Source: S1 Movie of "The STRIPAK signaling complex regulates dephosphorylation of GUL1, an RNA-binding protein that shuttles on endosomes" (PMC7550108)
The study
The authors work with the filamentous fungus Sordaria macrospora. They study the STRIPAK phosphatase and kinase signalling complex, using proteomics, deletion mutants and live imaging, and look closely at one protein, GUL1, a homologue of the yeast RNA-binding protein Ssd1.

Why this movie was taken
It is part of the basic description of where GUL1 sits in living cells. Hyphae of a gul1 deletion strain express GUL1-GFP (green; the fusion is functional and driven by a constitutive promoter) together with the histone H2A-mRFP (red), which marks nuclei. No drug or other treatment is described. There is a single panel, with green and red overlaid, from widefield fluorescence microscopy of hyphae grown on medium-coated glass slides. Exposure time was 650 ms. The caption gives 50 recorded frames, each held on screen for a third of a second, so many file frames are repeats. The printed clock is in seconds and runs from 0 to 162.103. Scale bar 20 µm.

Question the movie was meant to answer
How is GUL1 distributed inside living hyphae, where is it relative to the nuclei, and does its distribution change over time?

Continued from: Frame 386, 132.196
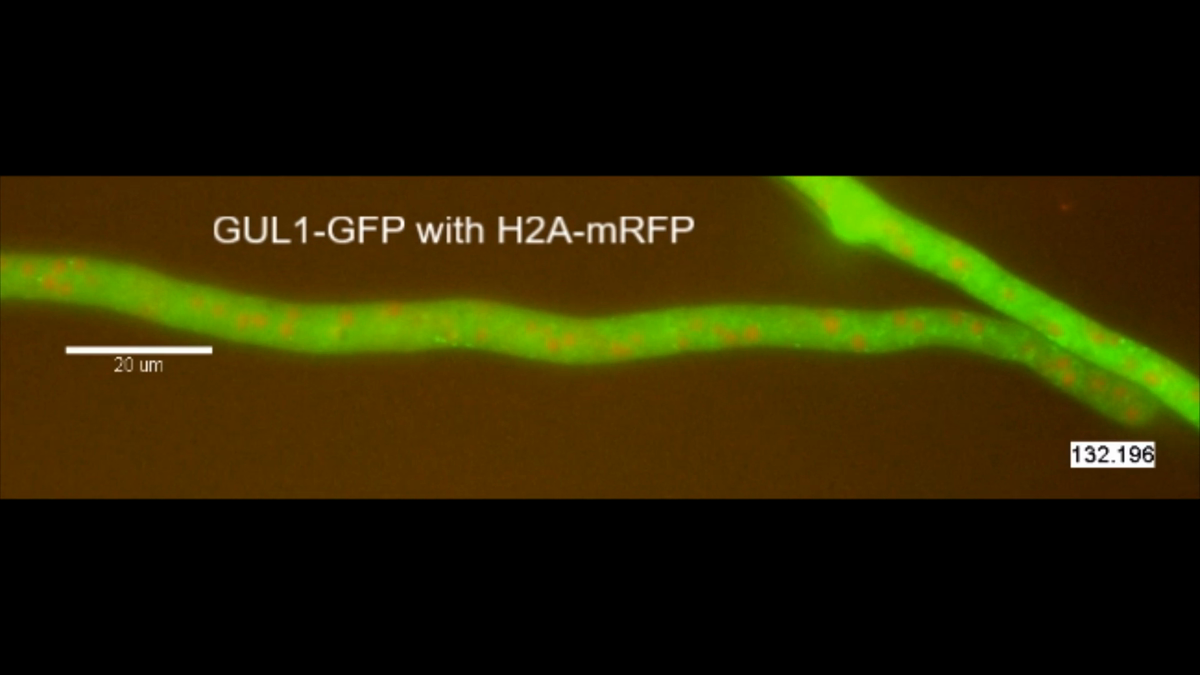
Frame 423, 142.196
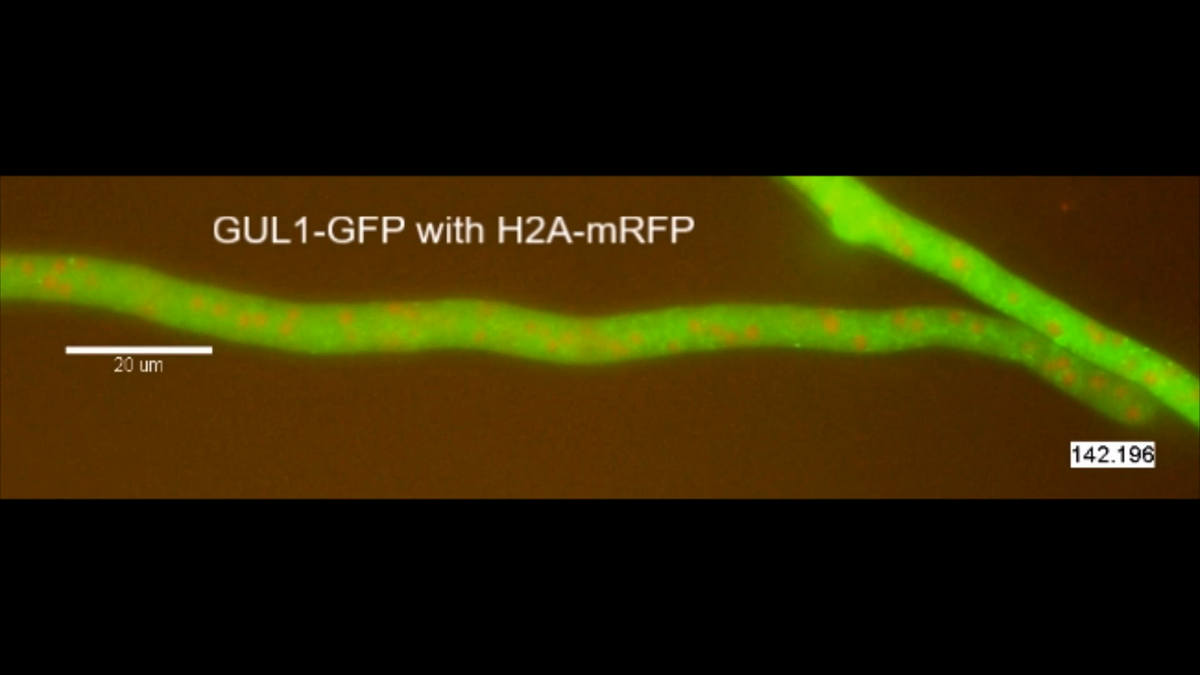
One nucleus of the dimmer hypha keeps travelling, with GUL1 just ahead of it. The nucleus that left the lower edge of the middle stretch moves about 5 µm farther from the tapered end in 10 seconds, roughly 0.5 µm/s. The brightest GUL1 spot advances the same way, about 2 µm in front, at 136 and 139 seconds, becoming broader and fainter until it is lost at 142 seconds. The spots at their earlier site have therefore probably moved on with the nucleus or left focus rather than dissolved in place. Another mid-hypha nucleus gains about 2 µm in the opposite direction, so selective pulling, probably on microtubules, is still active. In the brighter hypha one nucleus creeps 1 µm away from the bulge and the others stay within a few tenths of a micrometre, so there is no appreciable bulk flow; nuclei at the tapered end stay parked.

A different punctum on the same lower edge, much closer to the tapered end, holds its place throughout, and at the brighter hypha's outer edge a second punctum about 3 µm along persists while the earlier one dims, so several particles may be anchored near the cortex. Most GUL1 remains diffuse, without clear net assembly.

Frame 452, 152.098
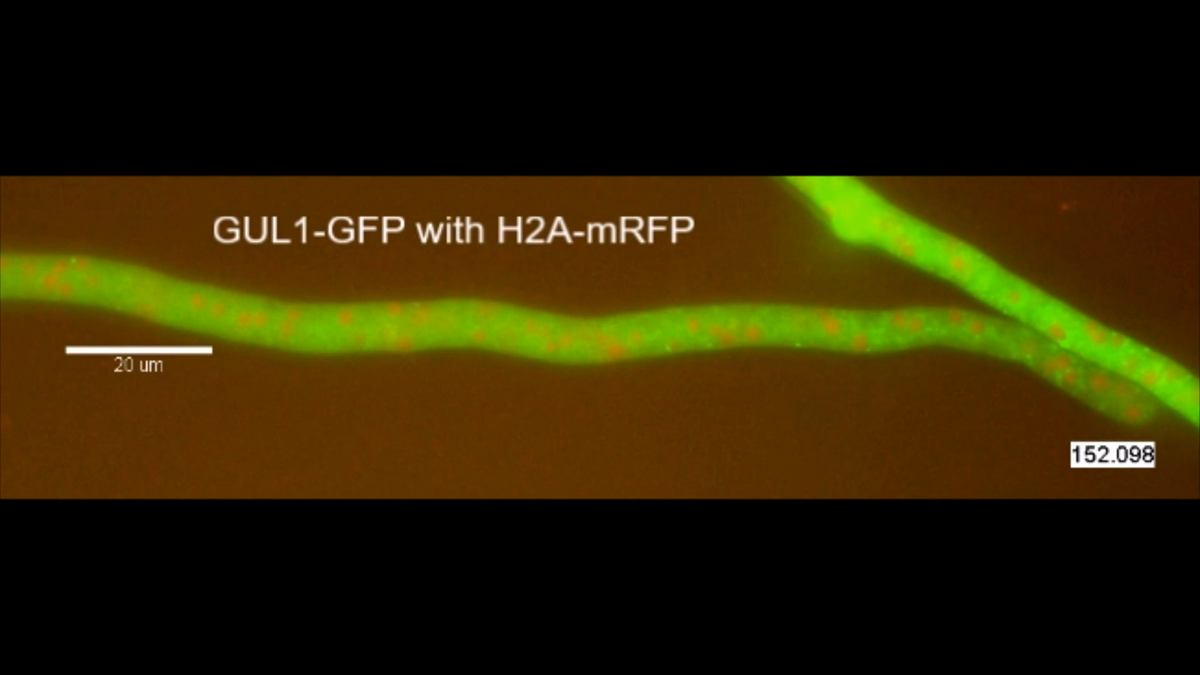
Nuclei at the tapered end hold position, and in the brighter hypha they move by no more than about 0.5 µm, so bulk flow is negligible. In the dimmer hypha's middle stretch a few nuclei still rearrange individually: one creeps about 1 µm toward the tapered end near the lower wall, another shifts about 1–2 µm that way, and others crowd together by 146 seconds and then separate. Local motor pulling probably drives this, but crowding and changing focus leave identities uncertain, and the nucleus that had been travelling away from the tapered end cannot be told from its neighbours.

Two GUL1 puncta keep their places throughout: the one on the dimmer hypha's lower edge, nearer the tapered end, and the second one at the brighter hypha's outer edge. Their persistence strengthens the case for tethering near the cortex. Small puncta also become clearer between the clustered nuclei near the tapered end and stay there over several exposures; about half of all puncta in that region keep their places. They could be held in that crowded cytoplasm, but sharper focus is possible and contact with nuclei is unproven. Most GUL1 stays diffuse, without clear net assembly.

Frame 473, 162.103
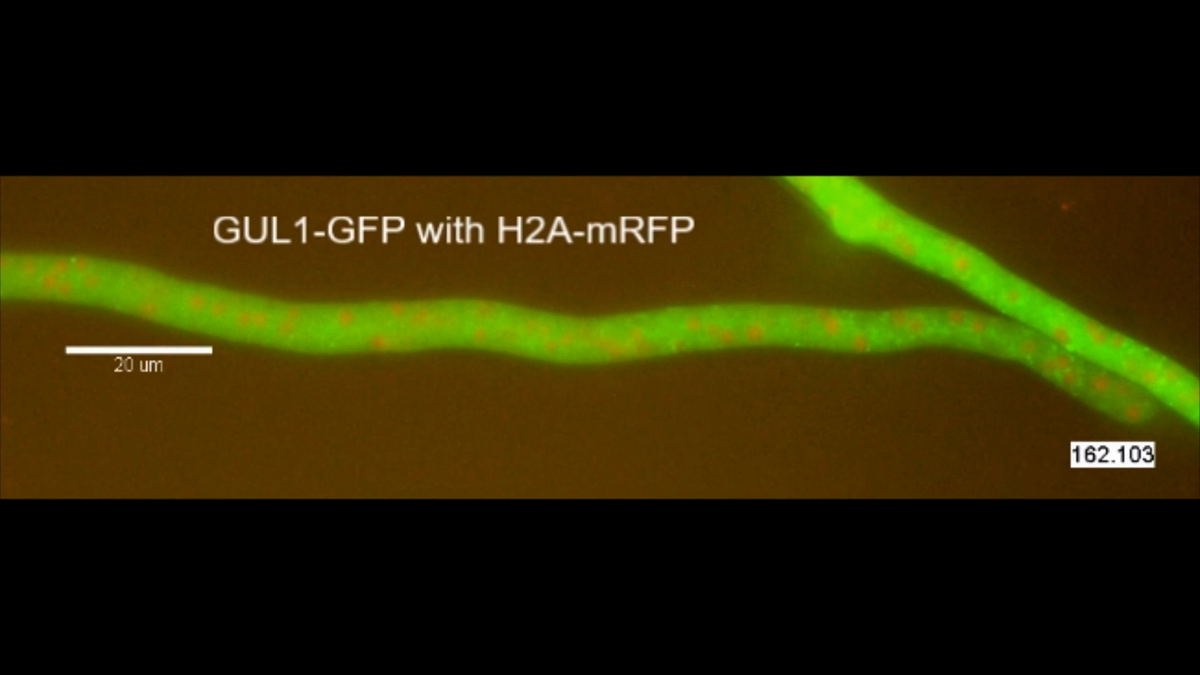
Two nuclei converge on each other along the lower wall of the dimmer hypha's middle stretch in the last 10 seconds. One shifts about 3 µm away from the tapered end and the other 2 µm or more toward it, until they can no longer be told apart. Opposite moves in one place fit selective motor pulling. Most other nuclei hold position, including those at the tapered end; in the brighter hypha only one shifts by nearly 1 µm, so bulk flow is still negligible.

GUL1 puncta at the brighter hypha's outer edge persist, supporting tethering near the cortex. About two thirds of those in the narrowing stretch and tapered end keep their places, while the ones among the clustered nuclei last until about 159 seconds and then change around still nuclei, so any hold there is temporary or focus has changed.

Over the whole movie, GUL1 is mainly diffuse in the cytoplasm and dimmer at nuclei, with a minor particulate pool that includes stationary, changing and travelling puncta. Most puncta show no preference for nuclei, but some of the brightest travel at the front of migrating ones. There is no clear net assembly. RNA binding and motor transport remain untested here.

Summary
These multinucleate hyphae keep most GUL1-GFP in the shared cytoplasm, with less signal at nuclei and a small share in puncta. In the brighter hypha, nuclei and the cytoplasmic GUL1 pattern drift together away from its bulge, about 0.1 µm/s in the first 30 s and far slower later, so weak flow probably carries both; a few nuclei outrun it. In the dimmer hypha there is no net flow, yet single nuclei travel both ways past resting neighbours throughout, at roughly 0.3–1 µm/s. The longest run, along the lower wall toward the tapered end, covers nearly 30 µm between about 15 and 96 s, through a mid-hypha crowd at 76–89 s. A focal change between 96 and 99 s breaks the tracks, but runs continue: one nucleus probably covers 23 µm from 99 to 132 s. Motors on microtubules probably pull them, although neither is labelled. Some bright GUL1 puncta move at the front of travelling nuclei, notably at 46–73 s and 122–139 s. In the narrowing stretch and tapered end about two thirds of fine puncta keep their places from one exposure to the next. No net assembly or visible tip growth occurs.

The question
The movie answers the question largely. GUL1 is mainly cytoplasmic and diffuse, with a minor punctate pool. Nuclei appear as dimmer spots in the GUL1 signal, so the fusion is mostly kept out of them, though blur from cytoplasm above and below cannot exclude a small nuclear share. Puncta overall lie near nuclei hardly more often than chance predicts, but a few bright ones accompany migrating nuclei. The overall distribution does not change; individual puncta do, some staying for tens of seconds, some changing between exposures, some travelling with nuclei. Exposures 3.3 s apart, a long exposure and changing focus prevent tracking of fast particles, so their speeds and transport remain unresolved, as does whether puncta contain RNA.

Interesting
1. Bright GUL1 puncta travel at the front of some migrating nuclei, including one that reverses. They may be attached there, pushed, or on the same microtubule track. In Neurospora, GUL-1 aggregates traffic on microtubules and associate with perinuclear regions under stress (PMC10512220); in an oomycete, the centrosome leads stretched, moving nuclei (PMC6775453). Confidence is fairly high for shared travel, low for the link. Fast dual-colour imaging with spindle-pole and microtubule markers would test it.

2. Nuclei in the dimmer hypha travel both ways past resting neighbours, and some reverse, while the brighter hypha shows mainly weak flow. Opposing motors or mixed microtubule polarity could explain the first. Confidence is high that movement is selective, low about the mechanism. Labelled microtubules, benomyl and dynein or kinesin mutants would test it.

3. Many GUL1 puncta stay in place while others change. Those at hyphal edges may be tethered at the cortex, where mRNAs for wall proteins could be used; others may only be cytoplasm between unlabelled organelles. Confidence is high for persistence, low for tethering. Fast confocal stacks with membrane, organelle and RNA labels would distinguish these.

